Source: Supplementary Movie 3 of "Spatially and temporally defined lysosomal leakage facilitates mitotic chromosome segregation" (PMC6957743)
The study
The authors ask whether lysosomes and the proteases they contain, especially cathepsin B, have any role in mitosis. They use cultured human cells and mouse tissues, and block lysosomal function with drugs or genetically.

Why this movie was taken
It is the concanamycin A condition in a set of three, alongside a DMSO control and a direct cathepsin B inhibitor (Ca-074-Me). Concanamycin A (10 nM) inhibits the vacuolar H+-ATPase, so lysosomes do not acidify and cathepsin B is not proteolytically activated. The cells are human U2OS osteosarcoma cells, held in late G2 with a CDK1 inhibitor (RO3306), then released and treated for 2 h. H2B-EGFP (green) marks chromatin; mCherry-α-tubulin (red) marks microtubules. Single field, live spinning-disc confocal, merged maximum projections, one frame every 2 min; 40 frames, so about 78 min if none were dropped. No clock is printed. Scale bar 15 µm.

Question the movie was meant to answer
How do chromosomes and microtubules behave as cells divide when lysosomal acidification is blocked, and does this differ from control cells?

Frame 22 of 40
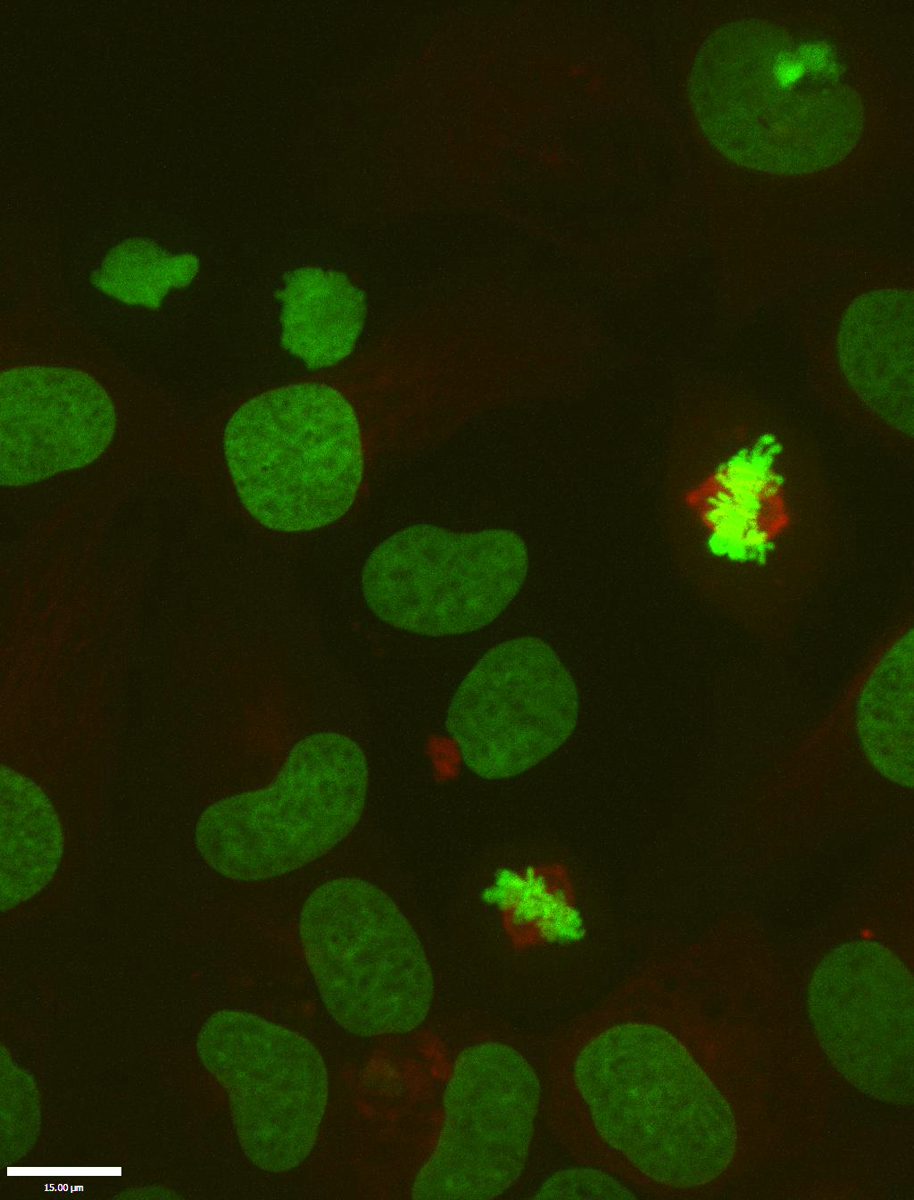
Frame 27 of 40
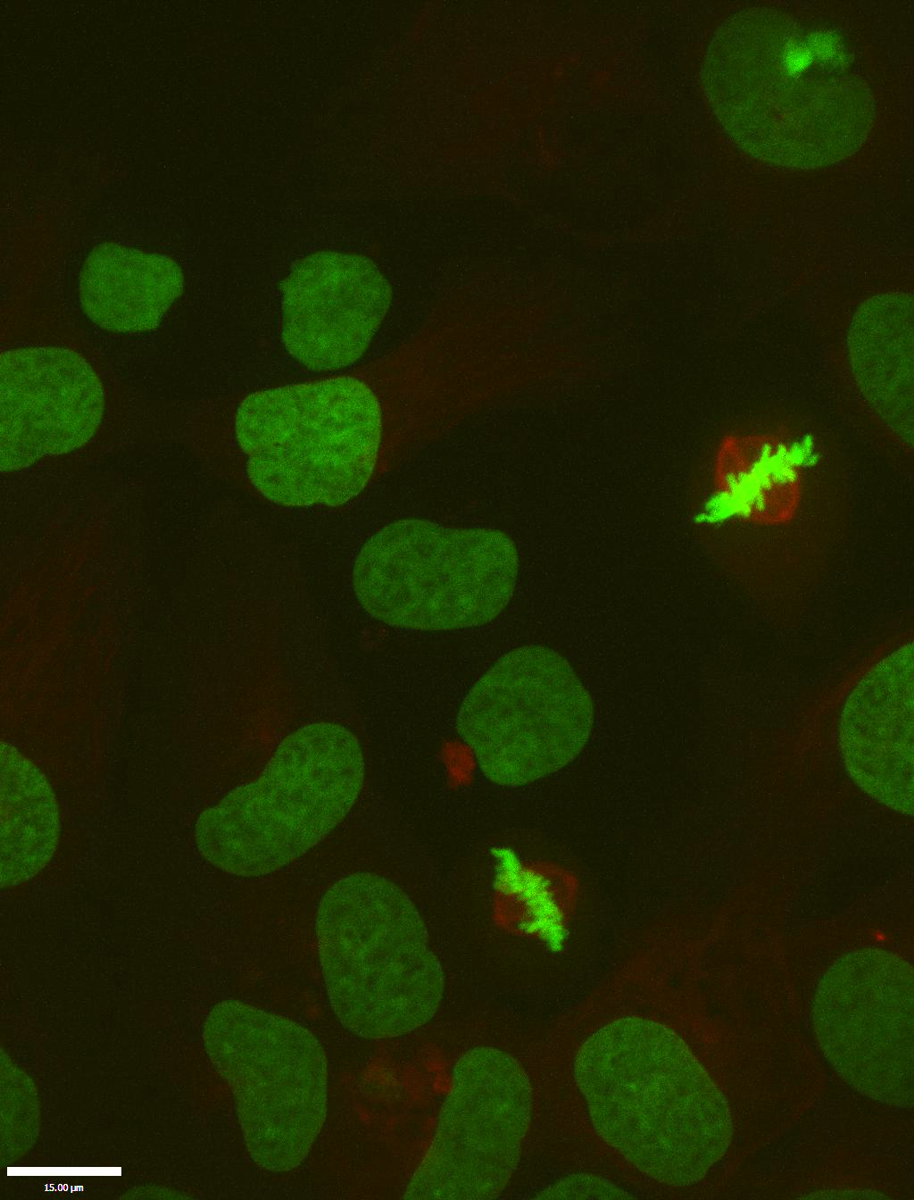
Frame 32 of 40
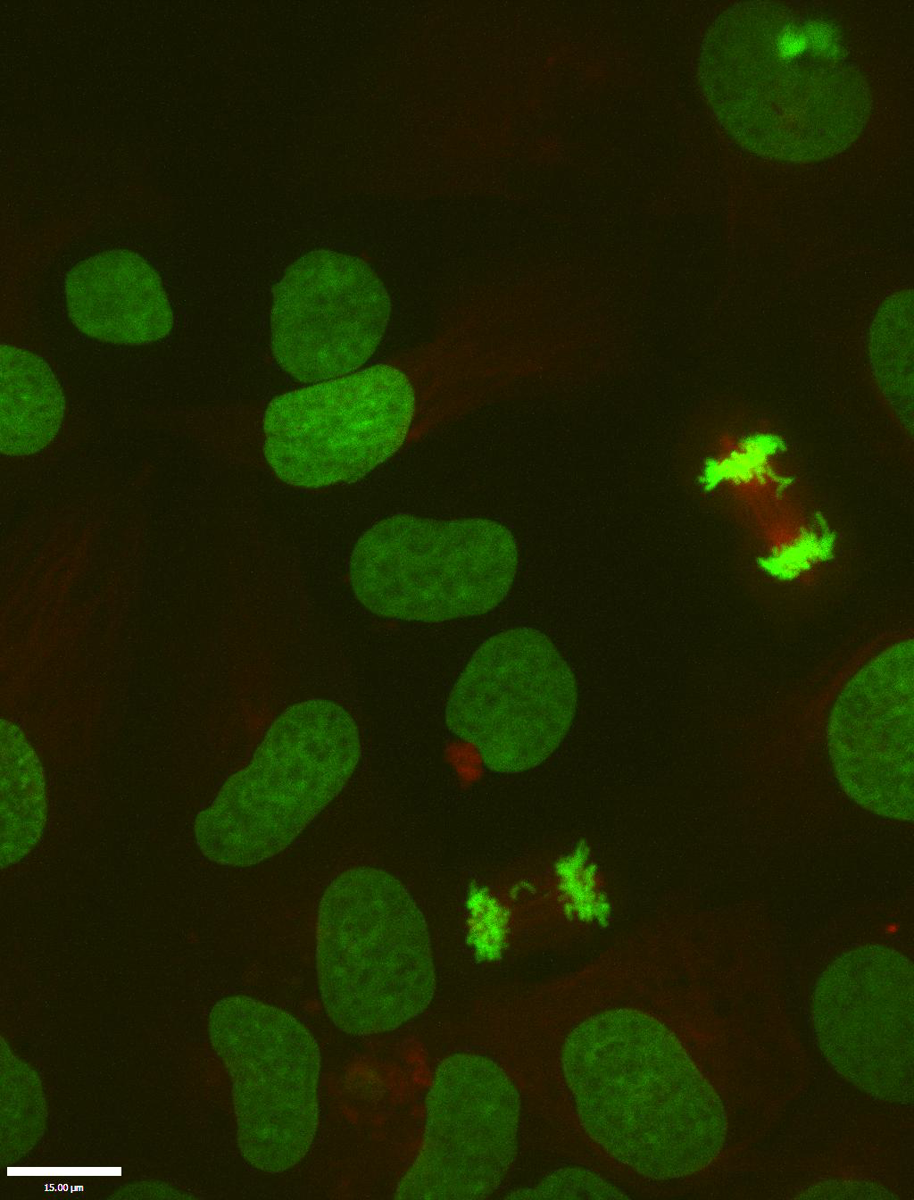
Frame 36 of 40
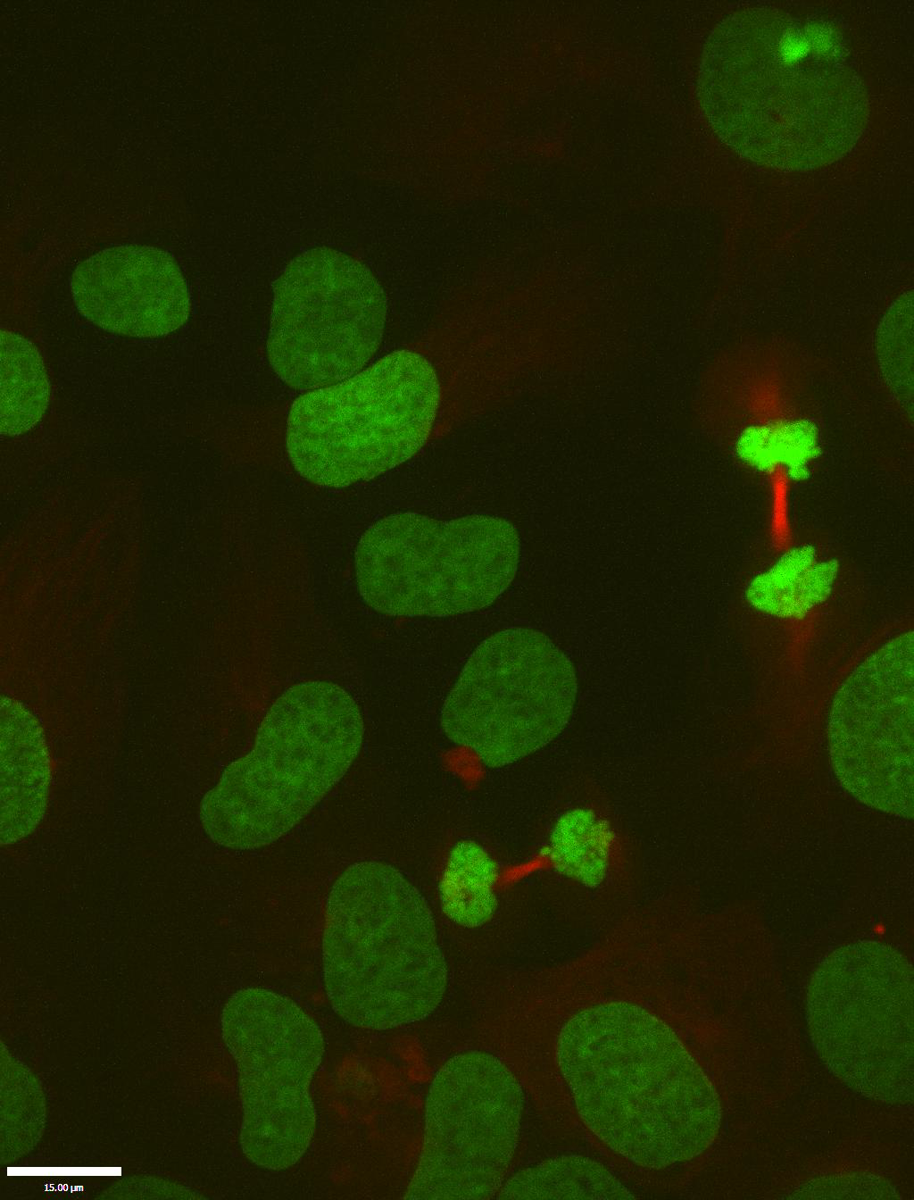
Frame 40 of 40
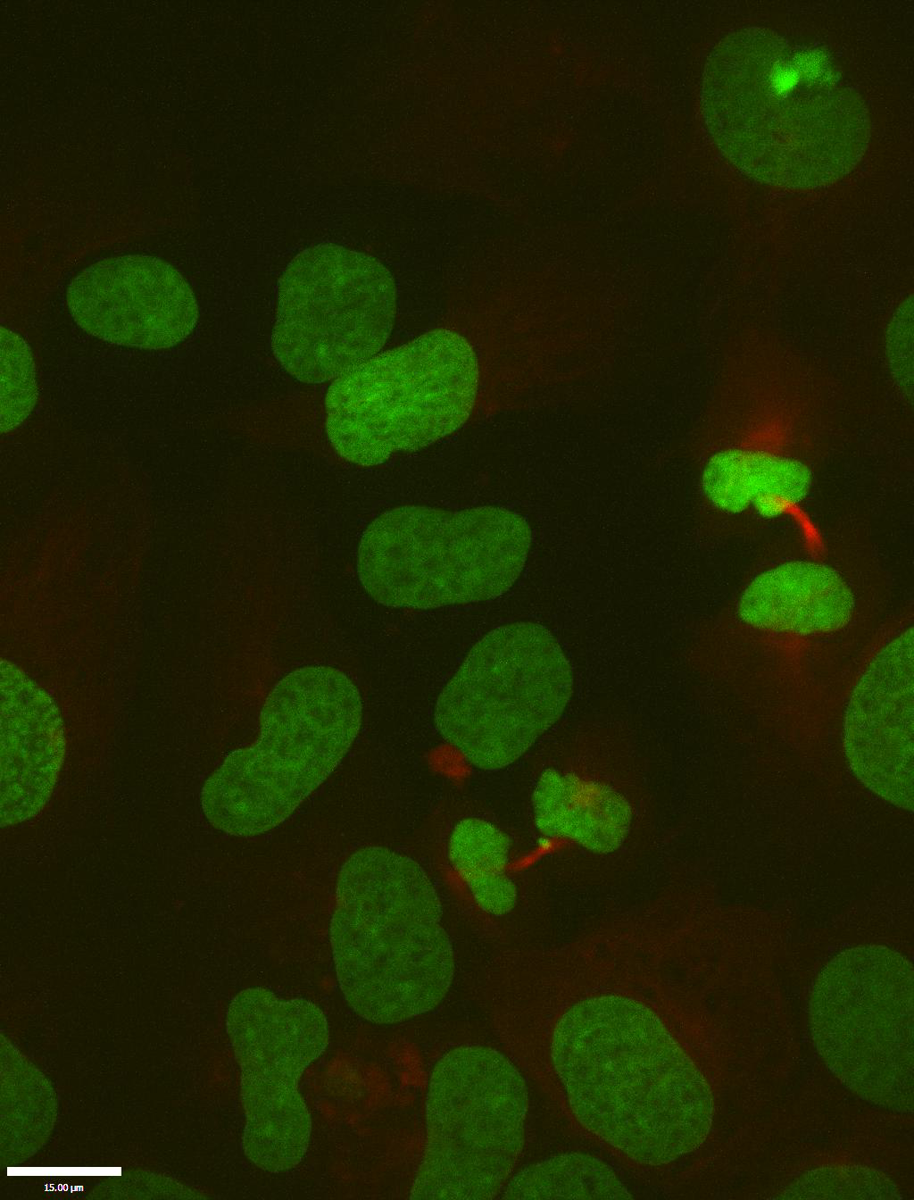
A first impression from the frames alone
Lagging chromatin resolves into two pieces with different fates, one stranded on the midzone bundle. Seen: chromatin lies between the sisters from early anaphase, looks like paired rods, then an arc, then two rods in line. One piece joins a daughter. The other reaches the opposite mass, then stands apart as a compact bright dot on the midzone bundle by frames 38-40. Known: lagging chromatin can form micronuclei, and chromatin in the bridge can delay abscission. Inference: the two-way split fits late disjunction of one sister pair better than one merotelic chromatid. The second piece's apparent arrival and later separation suggests it was never captured by the reforming envelope, or that midzone microtubules held it. This is the movie's only clear segregation error and the outcome the drug was meant to test, but it is one cell in a line with a high baseline error rate.

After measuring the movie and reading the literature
Lagging chromosome pair splits late; one piece stranded
In one dividing cancer cell with blocked lysosome acidification, a pair of similar chromosome pieces stayed behind and came apart several minutes late towards opposite sides, where one merged with a daughter chromosome mass and the other was still a small dense dot beside the other nucleus when the movie ended.

What cannot be tested comes first. Whether the pieces are sisters, how they were linked, whether one lies outside the nuclear envelope and whether the drug caused this all need markers or cell numbers that the movie lacks.

The visible sequence is real in 1 of 3 divisions here, and the split is seen in 1 of 10 divisions viewed across four movies. At frame 30 the masses part and leave a small ring-like body. Two minutes later it is two parallel rods across the spindle, then an arc joined at its apex with free ends pointing to opposite poles, then two rods in line. Pair and arc carry similar histone signal (14.0k, 13.4k); the two rods carry 7.6k and 7.2k.

The pieces then differ. The left merges with the left mass. The right runs within the midzone bundle to the edge of the right mass, and from frame 37 is a dense dot 0.4-1.0 um from that nucleus in projection. Arrival followed by departure is undecided, because contact and overlap look alike in frames 34-36. Stranding on the bundle is not supported: in frames 36-39 the dot is off the bundle axis, beyond its half-width though touching its edge, and shifts along it. Two measurements go against permanent exclusion: the gap shrinks to 0.39 um by the end, and the dot's signal rises to 14.0k, which I cannot explain fully.

I favour a sister pair that opened late from one end. A single stretched chromatid fits poorly, because two rods precede the arc. The nearest paper I opened describes this 'unzipping' for sister acentric fragments in fly neuroblasts. A telomere-joined pair with outward centromeres, as drawn in the source paper's Fig. 5b, would look alike.

In other movies, the Ca-074-Me cell has a bridge and small lagging bodies. One of two CTSB siRNA cells has a lagging rod that becomes a dense dot and then rejoins or overlaps its nucleus, so this dot may do so too. No DMSO division of three shows a lagging body, but two leave focus.

The paper reports about 30% abnormal anaphases with the drug against 15%, driven by telomere-positive bridges; lagging chromosomes and acentric fragments carry no significance mark. Supplementary Fig. 4c marks a similar lagging body. I did not open every figure, but found no account of this split.

Verdict: a readable single example of a known kind of error. What is left as new is one human cell with this appearance and two visible fates; its mechanism is unproven.

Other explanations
(1) One merotelic chromatid stretched and broken: single arc in frame 32 is for; two rods already in frame 31 and similar halves are against. About 0.12.
(2) Two unrelated lagging chromosomes: U2OS is error-prone (DMSO about 15-18% abnormal anaphases); side-by-side pairing, joined end and similar content are against. About 0.15.
For the dot, separately: (3) held by midzone microtubules: rod lies in the bundle in 33-35 and touches its edge later; against, it is off-axis in 36-39 and shifts along the bundle. About 0.2. 
(4) Left out of the right nucleus as a micronucleus: dense, separate in projection for four frames; no envelope marker. About 0.45. 
(5) It is about to rejoin, or is joined out of plane: gap down to 0.39 um at the end, and the one comparable dot (1 of 1, CTSB siRNA) rejoins or overlaps its nucleus. About 0.35.
(6) Drug-caused: cannot tell; the paper finds lagging chromosomes and acentric fragments not marked as raised by ConA.

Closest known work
Nearest: PMC7886193 (opened, passages), Drosophila neuroblasts with induced acentrics: sister acentrics lag and separate late by sliding (49%), unzipping (31%) or all at once (20%), N = 45; micronuclei in 24% (4/17) of divisions. Same: paired rods, one end last, opposite poles, occasional exclusion. Differs: fly, induced acentrics, telomere markers. Left as new: one human cell with this appearance and two visible fates, without proof that the pieces are acentric or sisters.
PMC8629432 (opened, passages): human lagging kinetochores mostly corrected in anaphase; uncorrected ones raise micronuclei. Differs: kinetochore tracking.
PMC7652394 (opened, passages): single human sister-chromatid fusion raises micronuclei. Differs: no anaphase split in the passages read.
PMC6957743 (source, opened): same error classes.
PMC8909281, PMC10307639: search results only.

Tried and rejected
Repeated frames: none in 29-40. Clipping: present in the large masses, absent in rods and dot. Codec texture along the bundle: faint, well below the rods. Following the right rod into the dot by signal: failed, 7.2k to 10-14k, so not used as proof. Left rod after merging: 10.8k in frame 34 includes the mass, not used. Held on the bundle: not supported for 36-39. Positive control for detection: the same threshold method separates a lagging body in the CTSB siRNA movie in frames 15, 16, 21, 23 (5.8-8.4k against masses of 344-414k) but loses it where it touches the mass, and separates two small bodies in Ca-074-Me.

